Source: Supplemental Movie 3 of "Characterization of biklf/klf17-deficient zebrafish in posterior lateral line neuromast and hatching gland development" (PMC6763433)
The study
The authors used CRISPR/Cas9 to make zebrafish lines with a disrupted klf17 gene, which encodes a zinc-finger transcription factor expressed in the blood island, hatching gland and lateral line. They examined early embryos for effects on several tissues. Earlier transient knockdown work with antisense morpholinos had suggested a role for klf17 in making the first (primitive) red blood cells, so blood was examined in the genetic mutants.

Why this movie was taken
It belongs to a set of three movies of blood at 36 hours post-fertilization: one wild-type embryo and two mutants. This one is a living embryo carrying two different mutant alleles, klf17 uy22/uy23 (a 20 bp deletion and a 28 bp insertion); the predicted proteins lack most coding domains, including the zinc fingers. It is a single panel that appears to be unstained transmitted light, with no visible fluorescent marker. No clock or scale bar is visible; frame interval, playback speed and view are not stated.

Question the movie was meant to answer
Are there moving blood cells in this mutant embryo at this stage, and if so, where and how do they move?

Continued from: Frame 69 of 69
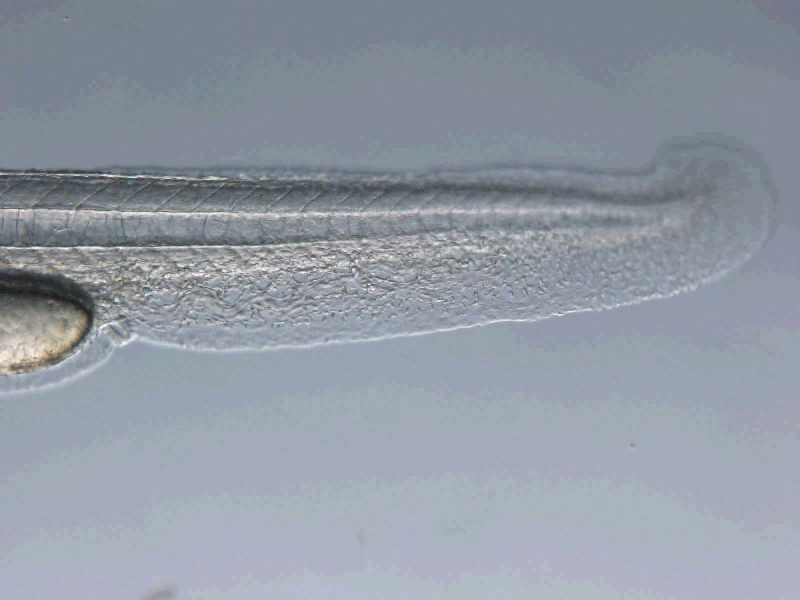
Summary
In zebrafish embryos, the heart pumps blood tailward in the dorsal aorta and back through the caudal vein and its plexus, a venous net whose channels divide around islands of tissue. This klf17 mutant does the same. Grains in the aorta stepped tailward, and those in the winding caudal vein stepped headward, by about a third of a muscle-segment length per frame when flow was slowest. About ten surges passed, in which separate grains drew out into smooth trails and then broke up again. Aortic onsets fell near frames 3, 11, 18, 26, 33, 40, 48, 54, 61 to 62 and 68, averaging a little over seven frames apart, and the vein followed by about a frame. Each came on abruptly and faded over a few frames, as expected if a pressure pulse accelerates cells and drag slows them. Muscle segments, notochord and fin edge showed no such rhythm, which argues against a compression effect, and the surges persisted to the end. Some island edges outlasted the trails, so they are probably vessel walls. Without a frame interval these times cannot be converted to seconds.

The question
Yes, blood cells move in this mutant. They run tailward beneath the notochord in the dorsal aorta, turn before reaching the tail tip, and return through a few distal channels that merge into one main winding vein behind the cloaca, with fainter side channels above it. They move in pulses. Compare grains at frames 9, 38 and 46 with trails at 42, 49, 63 and 69; frame pairs 9 to 10, 31 to 32 and 66 to 67 show aortic movement best. Individual cells were not followed; direction comes from groups of cells. The wild-type and klf17 uy22/uy22 movies show the same loop with tailward aortic flow. Intact Klf17 is therefore probably not essential for making all circulating blood. Later work fits this: klf17 single mutants have red cell numbers comparable to wild type at two days, while klf1-klf17 double mutants have fewer (PMC10415360). A modest shortage here cannot be excluded without counts.

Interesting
1. Flow is more strongly pulsatile, and its rhythm longer, than in the other two movies: about 7.3 frames per surge, against 6.1 in wild type and 5.6 in the uy22/uy22 mutant. If all were filmed at one rate, this heart beat more slowly. That could reflect temperature, anaesthesia, stage or genotype. The frame counts are firm, but a link to klf17 is very uncertain with one embryo each. Heart and tail imaging at a known frame rate in genotyped siblings would test it.

2. The perfused venous net looks simpler than in wild type: about 1.8 flowing channels per cross-section and five islands, against 2.3 and eight to ten. The uy22/uy22 movie shows about 1.1, but pigment cells hide part of its plexus. Delayed branching, earlier pruning or normal variation could explain this; in other embryos, blood becomes restricted to the ventral vein by 48 hours, and the number of pillars across the lumen varies greatly (PMC10706262). Confidence in a genotype effect is low. kdrl and gata1 reporters in staged clutchmates would test it.

3. Rounded refractile bodies in the upper plexus hold their place through the whole movie while blood moves past. They could be macrophages, attached blood cells or vessel lining. Confidence that they are resident is high, but low on identity. Time-lapse with mpeg1 and kdrl reporters would distinguish these.

4. The tail tip appears bent dorsally from first frame to last, whereas the wild-type tail is straight and the other mutant's only gently curved. The tip here is out of focus, so tilt or mounting is a strong rival to altered outgrowth. Blind scoring of unmounted, genotyped clutchmates would test it, with rescue by klf17 mRNA if it tracks with genotype.

